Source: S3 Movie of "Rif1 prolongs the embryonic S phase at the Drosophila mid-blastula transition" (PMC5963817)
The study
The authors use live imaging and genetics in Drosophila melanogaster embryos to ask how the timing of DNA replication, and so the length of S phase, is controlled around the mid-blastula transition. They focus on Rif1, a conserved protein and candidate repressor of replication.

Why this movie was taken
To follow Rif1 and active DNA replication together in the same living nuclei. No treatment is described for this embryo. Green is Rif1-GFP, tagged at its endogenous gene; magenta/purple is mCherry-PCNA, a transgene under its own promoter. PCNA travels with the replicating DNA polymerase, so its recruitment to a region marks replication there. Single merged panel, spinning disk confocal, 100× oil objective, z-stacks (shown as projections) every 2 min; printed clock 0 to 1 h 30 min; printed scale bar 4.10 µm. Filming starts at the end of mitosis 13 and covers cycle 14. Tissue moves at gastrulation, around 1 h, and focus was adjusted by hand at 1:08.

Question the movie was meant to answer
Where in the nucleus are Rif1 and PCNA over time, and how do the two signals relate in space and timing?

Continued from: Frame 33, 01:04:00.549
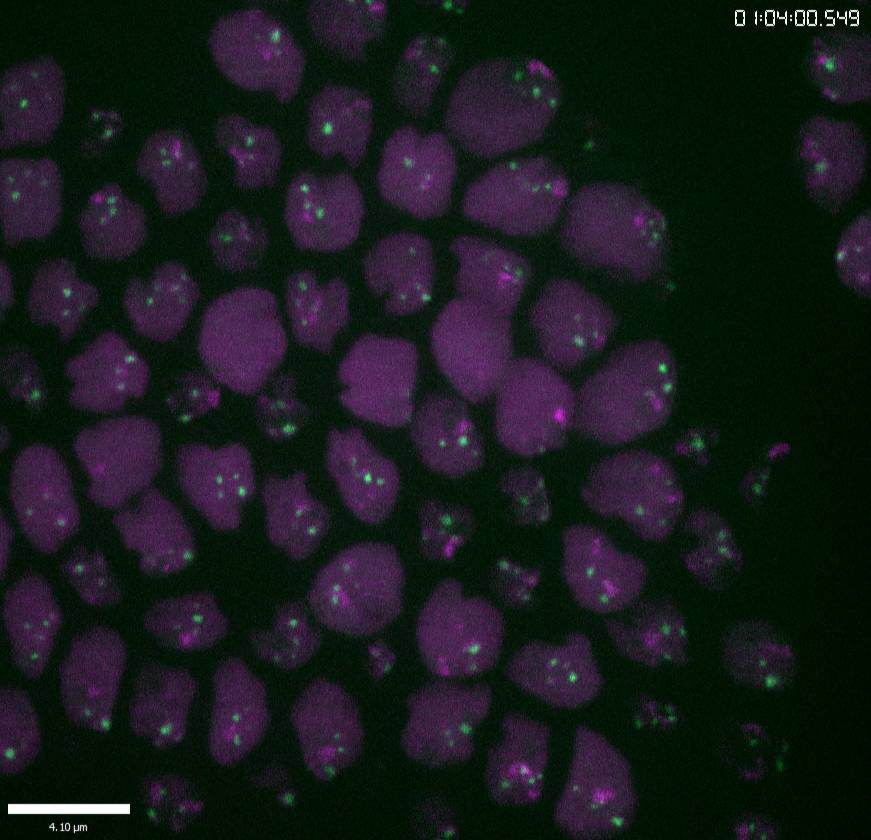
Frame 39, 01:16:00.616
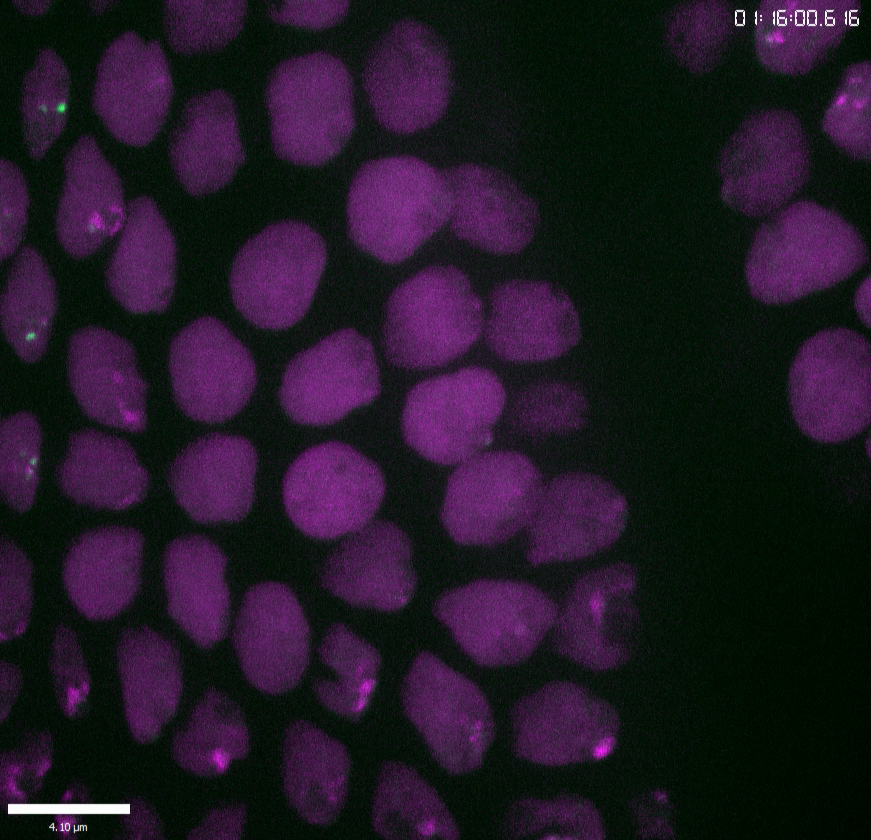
The last Rif1-marked blocks appear to be losing their brake and replicating in a rapid, locally staggered wave. Nuclei hold two to three Rif1 foci at 66 to 68 minutes, about one at 70 and almost none by 74. PCNA over these foci climbs meanwhile from about a seventh to a quarter above its surroundings, so many turn pale, and by 72 minutes it builds into large, intense patches at the same side of many nuclei, with little Rif1 left. Nuclei across the opening fold run a few minutes ahead: Rif1 foci at 64, mixed at 66, large PCNA patches nearly free of Rif1 at 68, smooth in most by 72. PCNA also brightens overall at 68, in nuclei and cytoplasm, with no matching Rif1 change, so imaging or display probably changed as well as focus and exaggerates the paleness; it cannot explain the later Rif1 loss. Bleaching is unlikely, since a few nuclei still hold bright Rif1 foci at 76 minutes, without strong PCNA patches. This is the clearest handover so far, although still correlative.

PCNA patches start to clear by 74 minutes and most are gone by 76, leaving a smooth nuclear pool, while some nuclei keep strong ones. Forks are probably terminating, slightly out of step between nuclei. However, the rounder, less lobed profiles suggest deeper sections as gastrulating tissue moves, so heterochromatin may have left the imaged depth in some nuclei, and completion of S phase is not certain.

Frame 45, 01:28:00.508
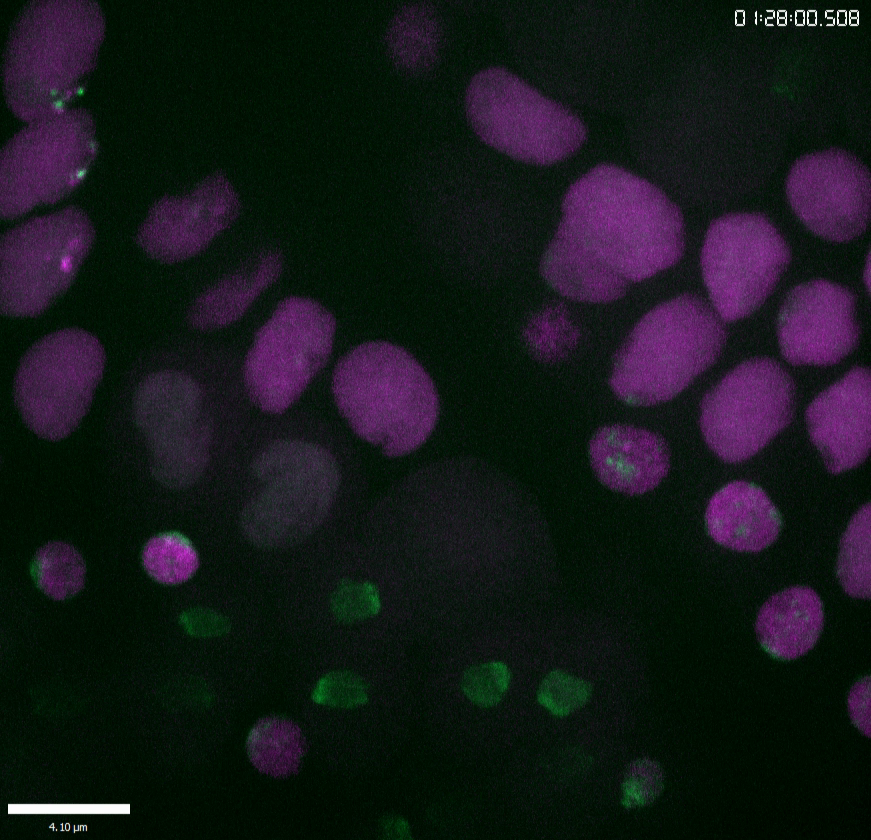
Some cells are now completing cycle 14, dividing and starting cycle 15, so they have very probably finished replication, resolving the last note's doubt for them. Beginning at 78 minutes, scattered nuclei lose PCNA into a faint haze filling large, rounded cells, as expected when the mitotic envelope becomes permeable. From 82 minutes, compact Rif1 territories appear, some in pairs, still lacking PCNA; by 84 minutes, small round nuclei, probably daughters, hold both proteins. Rif1 thus returns first, probably onto late-mitotic chromosomes, and PCNA follows with nuclear import. Rif1 patches cap one side of several daughters, probably heterochromatin clustered by anaphase pulling, while patchy PCNA suggests S phase resumes without an obvious gap.

Neighbours keep smooth PCNA, probably waiting in G2; in other work, patterned Cdc25/String times these divisions. A few elongated nuclei lag with Rif1 foci. In one, pale foci at 86 minutes become a PCNA spot with little Rif1 by 88, another probable handover.

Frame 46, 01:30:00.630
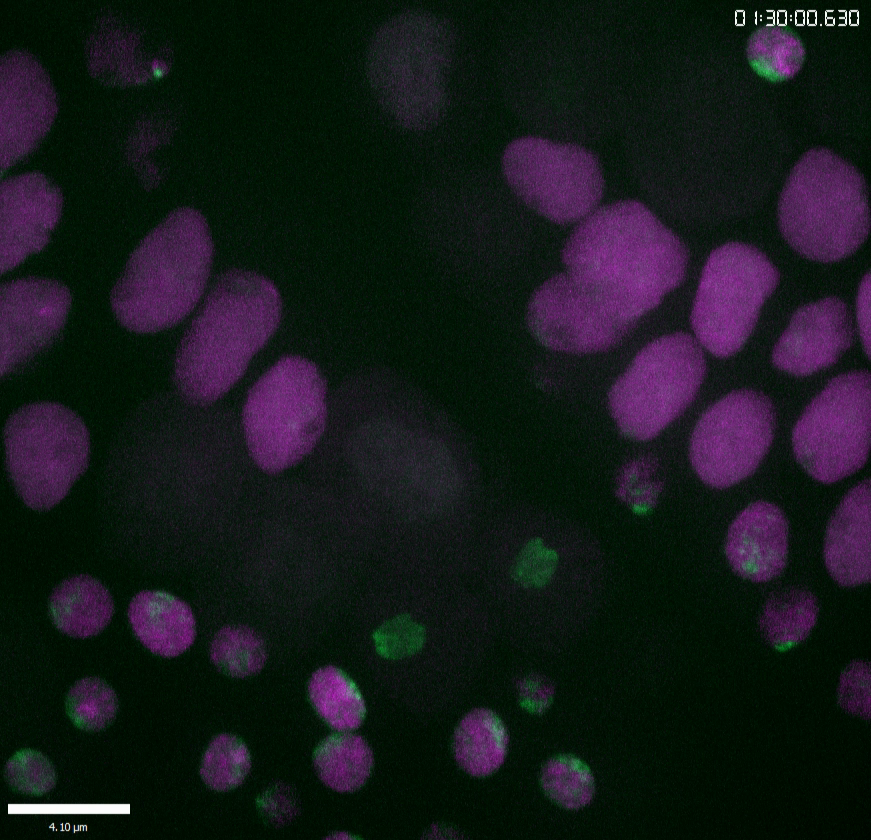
More cells are passing from G2 through mitosis into cycle 15, and one nucleus supports the earlier G2 reading: its smooth PCNA fill drops sharply within two minutes as a faint haze spreads around it. The two nuclei already dimming at 88 minutes, probably the next step, have dissolved into that haze, with no visible Rif1 on their chromosomes.

In the large rounded cell that showed only haze, a separated pair of Rif1 territories now appears without PCNA. Allowing for tissue drift, most earlier Rif1-only pairs have become rounder daughters filled with PCNA, supporting the order of Rif1 first, then PCNA with nuclear import. Rif1 already forms caps and foci there, so it again marks selected chromatin, probably satellite repeats, as S phase 15 likely begins.

In the lagging nuclei, Rif1 foci are gone from two, and the handover nucleus's PCNA spot has faded. Late replication may be ending there, but shifting depth could also explain both.

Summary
Rif1 marks selected chromatin early in cycle 14, leaves small domains first and large ones last, and the late PCNA patches gather mostly where Rif1 is weak or has faded. At 0:00, late in mitosis 13, Rif1 covers separated daughter masses almost evenly and PCNA is cytoplasmic. By 2 min PCNA fills the nuclei in a patchy pattern that is weaker where Rif1 is stronger, then evens out. Rif1 gathers into foci by 4–6 min, probably on satellite repeats.

Rif1 foci decline steadily from about twelve per nucleus at 10 min to seven at 24 and five at 40, while the three or so brightest persist with no sustained PCNA buildup on them. PCNA dims over this time but keeps small spots. From about 44 min PCNA patches form beside the remaining foci, which keep decreasing, although shifting imaging depth contributes. Between 68 and 74 min nearly all remaining foci fade while large PCNA patches form, and most of these are gone by 76 min. From 78 min some cells enter mitosis while neighbours keep smooth PCNA. Their daughters regain Rif1, then PCNA, by 84–90 min. Other work supports a phosphatase-based brake on origins (PMC9245680); this movie shows only its localization.

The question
Partly answered. In space the answer is fairly clear: Rif1 and PCNA patches are already partly complementary at 2 min, the pattern is blurred while PCNA fills the nuclei, and late PCNA patches and Rif1 foci occupy largely separate sites within the same nuclei, best seen at 64 min. In timing, Rif1 foci precede late replication, are lost in a staggered way from about 10 min, and generally fade as PCNA gathers nearby or in their place (44–52, 62–64, 66–72 and 86–88 min). That fits release before replication, locus by locus. However, pale foci show transient overlap, no PCNA gathering could be matched to most small foci lost before 40 min, and two-minute sampling, projection, nuclear movement and the 68-min change in imaging leave the exact order at most loci unresolved. The movie cannot show that Rif1 delays replication; that needs perturbation.

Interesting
1. Rif1 is undetected in the mitotic haze-filled cells, then appears in compact territories before PCNA returns (82–90 min). Rif1 may reload as mitotic kinase activity falls, before nuclear import resumes. The order is fairly certain, the cause speculative; in other work a Rif1 lacking kinase sites reassociates more strongly with mitotic chromosomes (PMC9245680). Image wild-type and phosphosite-mutant Rif1 with a histone marker through mitosis 14.

2. Cycle 15 daughters carry one-sided Rif1 caps almost immediately, whereas Rif1 was nearly even at the end of mitosis 13. In other work satellites have matured and clustered into a chromocenter by cycle 15, which rapidly recruits Rif1 (PMC9245680), so clustering or heterochromatin marks may speed recruitment. Moderately sure of the pattern, though the two mitotic stages may not match; unsure of the cause. Compare matched stages with HP1a and a satellite probe, with and without HP1a.

3. Nuclei that entered cycle 14 together lose their last Rif1 foci out of step: those across the fold finish a few minutes early, and a few still hold foci at 76–88 min. Release may depend on local kinase activity or repeat content; in other work very late replication follows the pattern of the Cdk1 activator Cdc25/String when Cdc7 is inhibited (PMC9245680). Moderately sure, because depth confounds it. Track one labelled satellite in full 3D stacks with a Cdk1 sensor, and inhibit Cdk1 or Cdc7.

